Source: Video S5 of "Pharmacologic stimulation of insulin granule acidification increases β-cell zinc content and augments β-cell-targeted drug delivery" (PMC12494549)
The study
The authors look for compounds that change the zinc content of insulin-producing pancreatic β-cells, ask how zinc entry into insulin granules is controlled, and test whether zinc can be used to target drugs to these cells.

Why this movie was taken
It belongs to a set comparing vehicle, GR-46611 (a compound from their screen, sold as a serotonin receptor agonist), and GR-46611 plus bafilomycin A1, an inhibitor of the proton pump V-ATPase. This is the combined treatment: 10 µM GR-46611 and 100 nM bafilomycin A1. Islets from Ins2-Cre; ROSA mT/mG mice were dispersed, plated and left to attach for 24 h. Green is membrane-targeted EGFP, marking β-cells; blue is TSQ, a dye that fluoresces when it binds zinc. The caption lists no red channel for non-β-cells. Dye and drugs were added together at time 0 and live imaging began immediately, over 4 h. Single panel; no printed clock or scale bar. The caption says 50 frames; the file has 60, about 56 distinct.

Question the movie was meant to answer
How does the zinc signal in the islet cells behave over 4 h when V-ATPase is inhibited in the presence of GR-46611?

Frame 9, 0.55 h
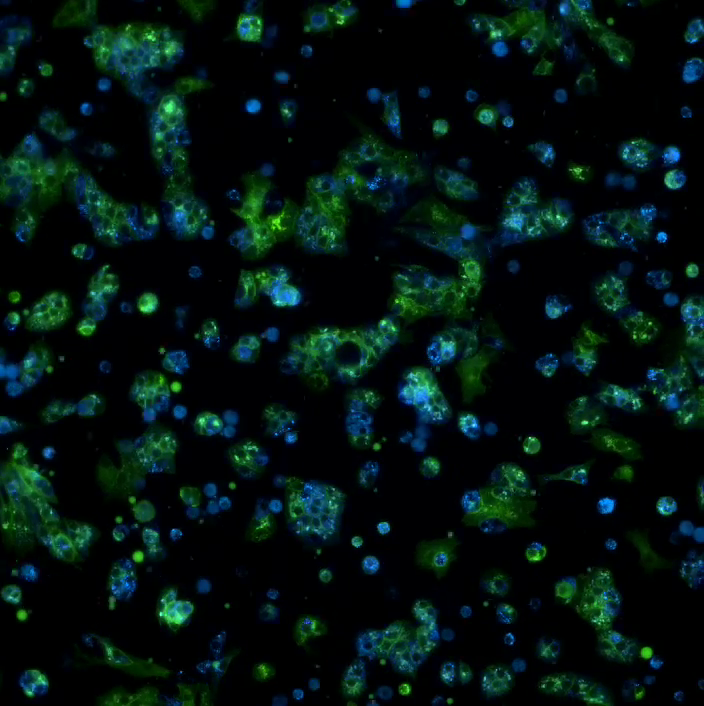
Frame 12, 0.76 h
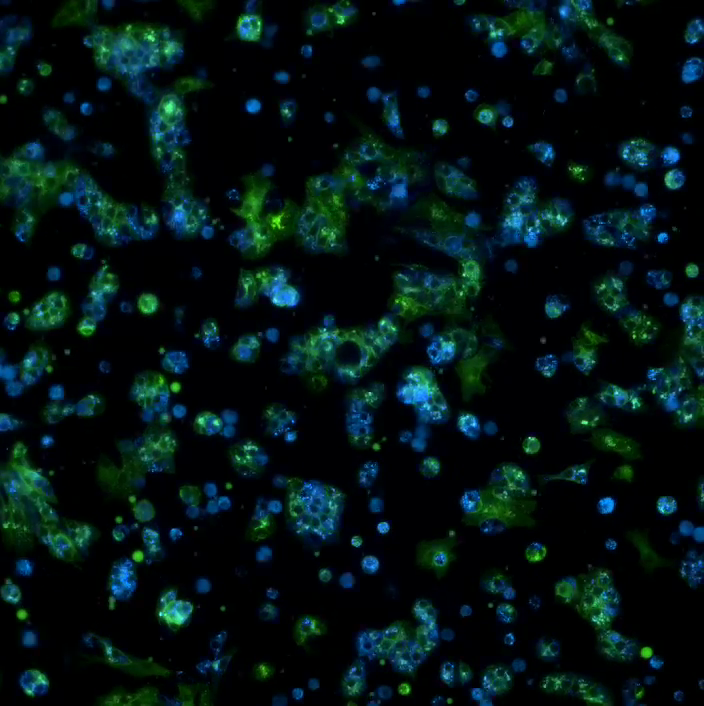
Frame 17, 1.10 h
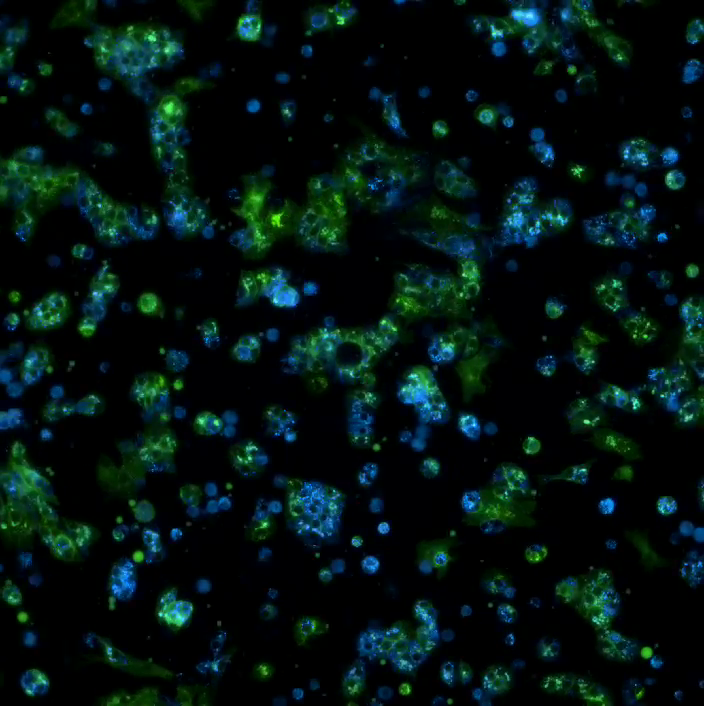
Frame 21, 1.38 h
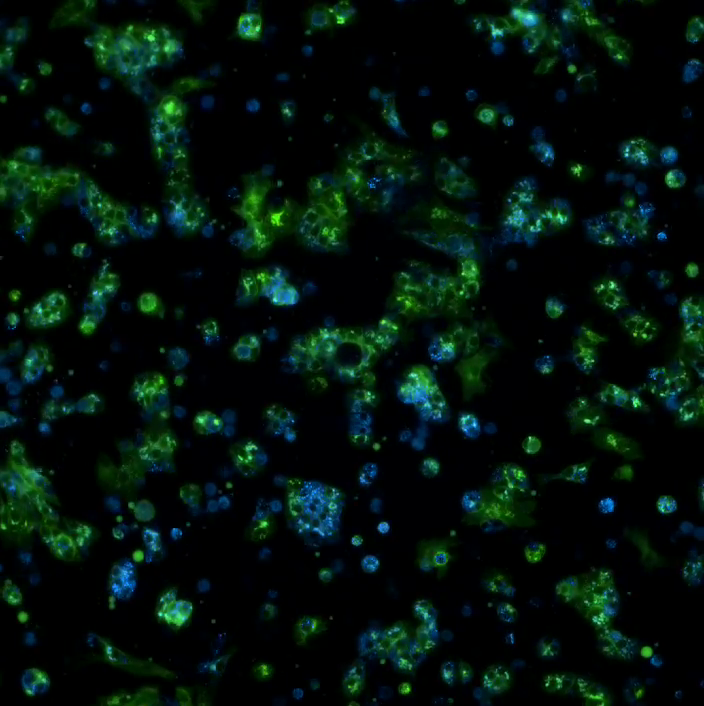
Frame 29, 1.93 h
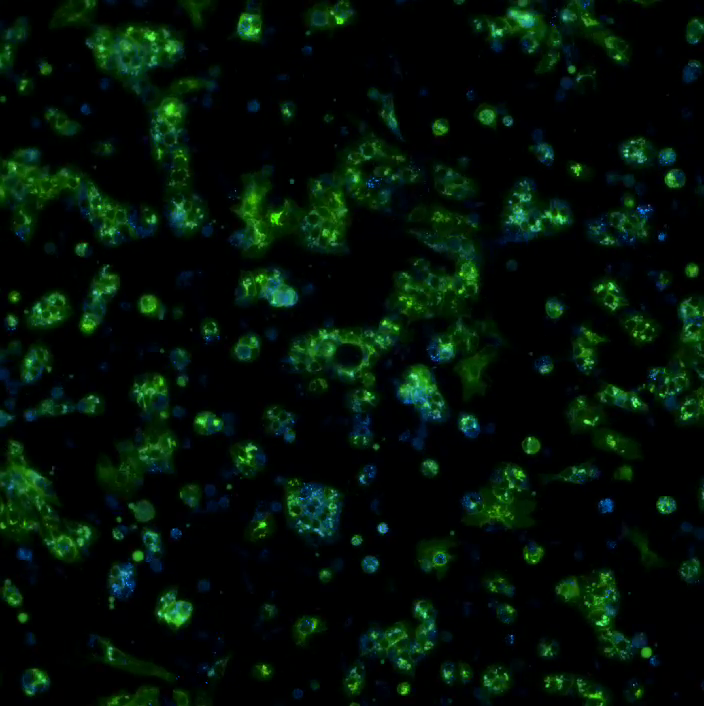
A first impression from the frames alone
TSQ signal turns from rise to fall almost in unison at about 1 h, even in loose round bodies. Frames: TSQ rises in nearly every object until about 0.9-1.0 h, then falls by 1.10-1.38 h in β-cells, EGFP-poor cells and evenly stained round bodies alike. The notes report that the vehicle and GR-46611-alone companions keep rising. Established: V-ATPase inhibition should stall proton-driven vesicular zinc loading, but that alone predicts a plateau in granule-rich cells, not a shared drop in bodies that may be dead and lack granules. Inference: something common to all of them may change, such as TSQ in the medium, dye retention or plasma-membrane permeability. In living cells, zinc leaking from vesicles could also induce metallothionein and ZnT1 after a delay and pull zinc away from TSQ. The shared timing is the clue that simple granule loading does not explain.

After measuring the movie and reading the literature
Zinc-dye signal falls everywhere, then needle-like objects appear
In the one movie with GR-46611 plus bafilomycin, the zinc-dye signal fell in 385 of 387 measured objects, EGFP-marked or not, starting at about 0.9 h, and needle-like blue objects then appeared between the cells; whether the cells lost zinc or the dish lost dye is untested.

First, what cannot be tested: the movie holds no dye re-addition, cell-free well, viability stain, total zinc or bafilomycin alone. So the cause of the fall is open.

The fall itself is real. In this one field given GR-46611 and bafilomycin, TSQ signal climbs for about 0.9 h and then drops in 385 of 387 registered objects; none ends brighter than its peak. Median peaks are 0.83 h in 79 EGFP-poor objects, including 35 evenly stained round bodies, and 0.90 h in 246 EGFP-positive ones. After removing frame-1 blue, half-loss is 1.31 and 1.45 h, so a small lag in EGFP-positive objects remains. In five movies without bafilomycin about 23 of 2,080 objects fall. Without a red channel, EGFP-poor objects cannot be named as any cell type.

The first reader missed two things. Twenty-five needle-like, stationary blue objects appear in dark cell-free ground, visible from about 1.3-1.5 h, against 3-9 detections in each other movie, where brighter cells may hide them; a looser count did not separate the movies. They brighten while cells dim in the same channel, which argues against a failing lamp. And ground far from cells is bluer early on than in the other movies, then darkens with or slightly before the cells, at about one grey level.

My best guess, about 45%, is that TSQ or its zinc complex leaves solution and objects give dye back. Several measurements go against it: needles become visible after cells begin to fall, those counted hold about 3% of the final blue, loss does not depend on needle distance, and fast-loading objects do not lose faster; in EGFP-poor ones the reverse holds. The paper's n = 3 mice argue against an isolated accident, and 100 nM bafilomycin has no obvious reason to precipitate a dye. The authors' reading, zinc lost from vesicles once proton pumping stops, stays at about 33% if extended to other living cells; zinc lost and crystallising outside is about 10%.

The source paper already plots the mean rise and fall (Fig. 4G) and describes depletion in beta-cells. I found no mention of EGFP-poor objects under bafilomycin or of needles. TSQ also reports protein-bound zinc.

The value is a caution: this movie alone does not show that the loss is specific to beta-cell granules, or that it is zinc rather than dye.

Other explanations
1) Zinc leaves acidic vesicles after V-ATPase block and is exported or buffered (the paper's reading, extended to other cells), about 33%. For: only the bafilomycin movie falls; pHrodo falls with bafilomycin and Fig. 4G is reproducible; V-ATPase is in every cell (general knowledge), so a shared drop in living cells fits; EGFP-positive objects turn and halve slightly later than EGFP-poor ones, so cell type matters a little. Against: does not readily predict the drop in evenly stained bodies, the needle-like objects, or the medium signal. Whether the bodies are dead is not known.
2) Delayed buffering by metallothionein/ZnT1, about 5%. Against: class medians one frame apart. No transcription evidence either way.
3) Zinc or zinc-TSQ lost from cells and crystallising outside (needles as consequence), about 10%. Fits the lag of the needles; early medium blue could be this too. Untested.
4) Lamp, exposure, focus, bleaching or scaling, <3%. Against: needles brighten in the same channel while cells dim, EGFP persists, other movies keep rising.
5) Permeability change or cell death, about 4%. EGFP and outlines persist; no viability dye.

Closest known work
Nearest, opened: PMC12494549 (source). Same: rise then fall of mean TSQ (Fig. 4G). Left as new: the fall resolved by object (385 of 387, including 79 EGFP-poor), and needle-like objects plus early blue medium in that movie.
PMC10141224 (opened): TSQ at 100 uM for 30 min; TSQ forms Zn(TSQ)2 and ternary TSQ-zinc-protein complexes, so it does not read free zinc alone. Differs: mammary lines, no bafilomycin; no precipitation or synchronous fall in passages read.
PMC7280249 (opened): astrocytes, 100 nM BafA1 for 60 min alkalinises lysosomes; cilostazol/cAMP raise lysosomal zinc. Differs: other dyes, no TSQ loss in passages read.
PMC5584528 (abstract only): bafilomycin raises mast-cell granule pH and alters granules.
PMC6443192 (abstract only): ZnT2 is a proton-coupled vesicular zinc antiporter, which fits the vesicle rival.
Nine searches returned no paper on a synchronous TSQ loss with bafilomycin or on TSQ needles; open papers, titles and abstracts only.

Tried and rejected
Class timing with unregistered frame-1 EGFP was rejected because of the early 15 px shift and redone. The incomplete loss in EGFP-positive objects shrank after subtracting frame-1 blue; a small lag remained. Loading versus losing speed: no overall link (rho -0.002), -0.31 in EGFP-poor, +0.16 in EGFP-positive, so passive dye exchange is not confirmed. Distance to needles: no link. A looser needle count (83 of 146 new objects elongated in the main movie; 40-141 elongated in other movies) does not single out this movie, because it catches cell rims; only the stricter isolated-object test does. Lamp/focus failure rejected. A check failed on a format error and was rerun as a check.

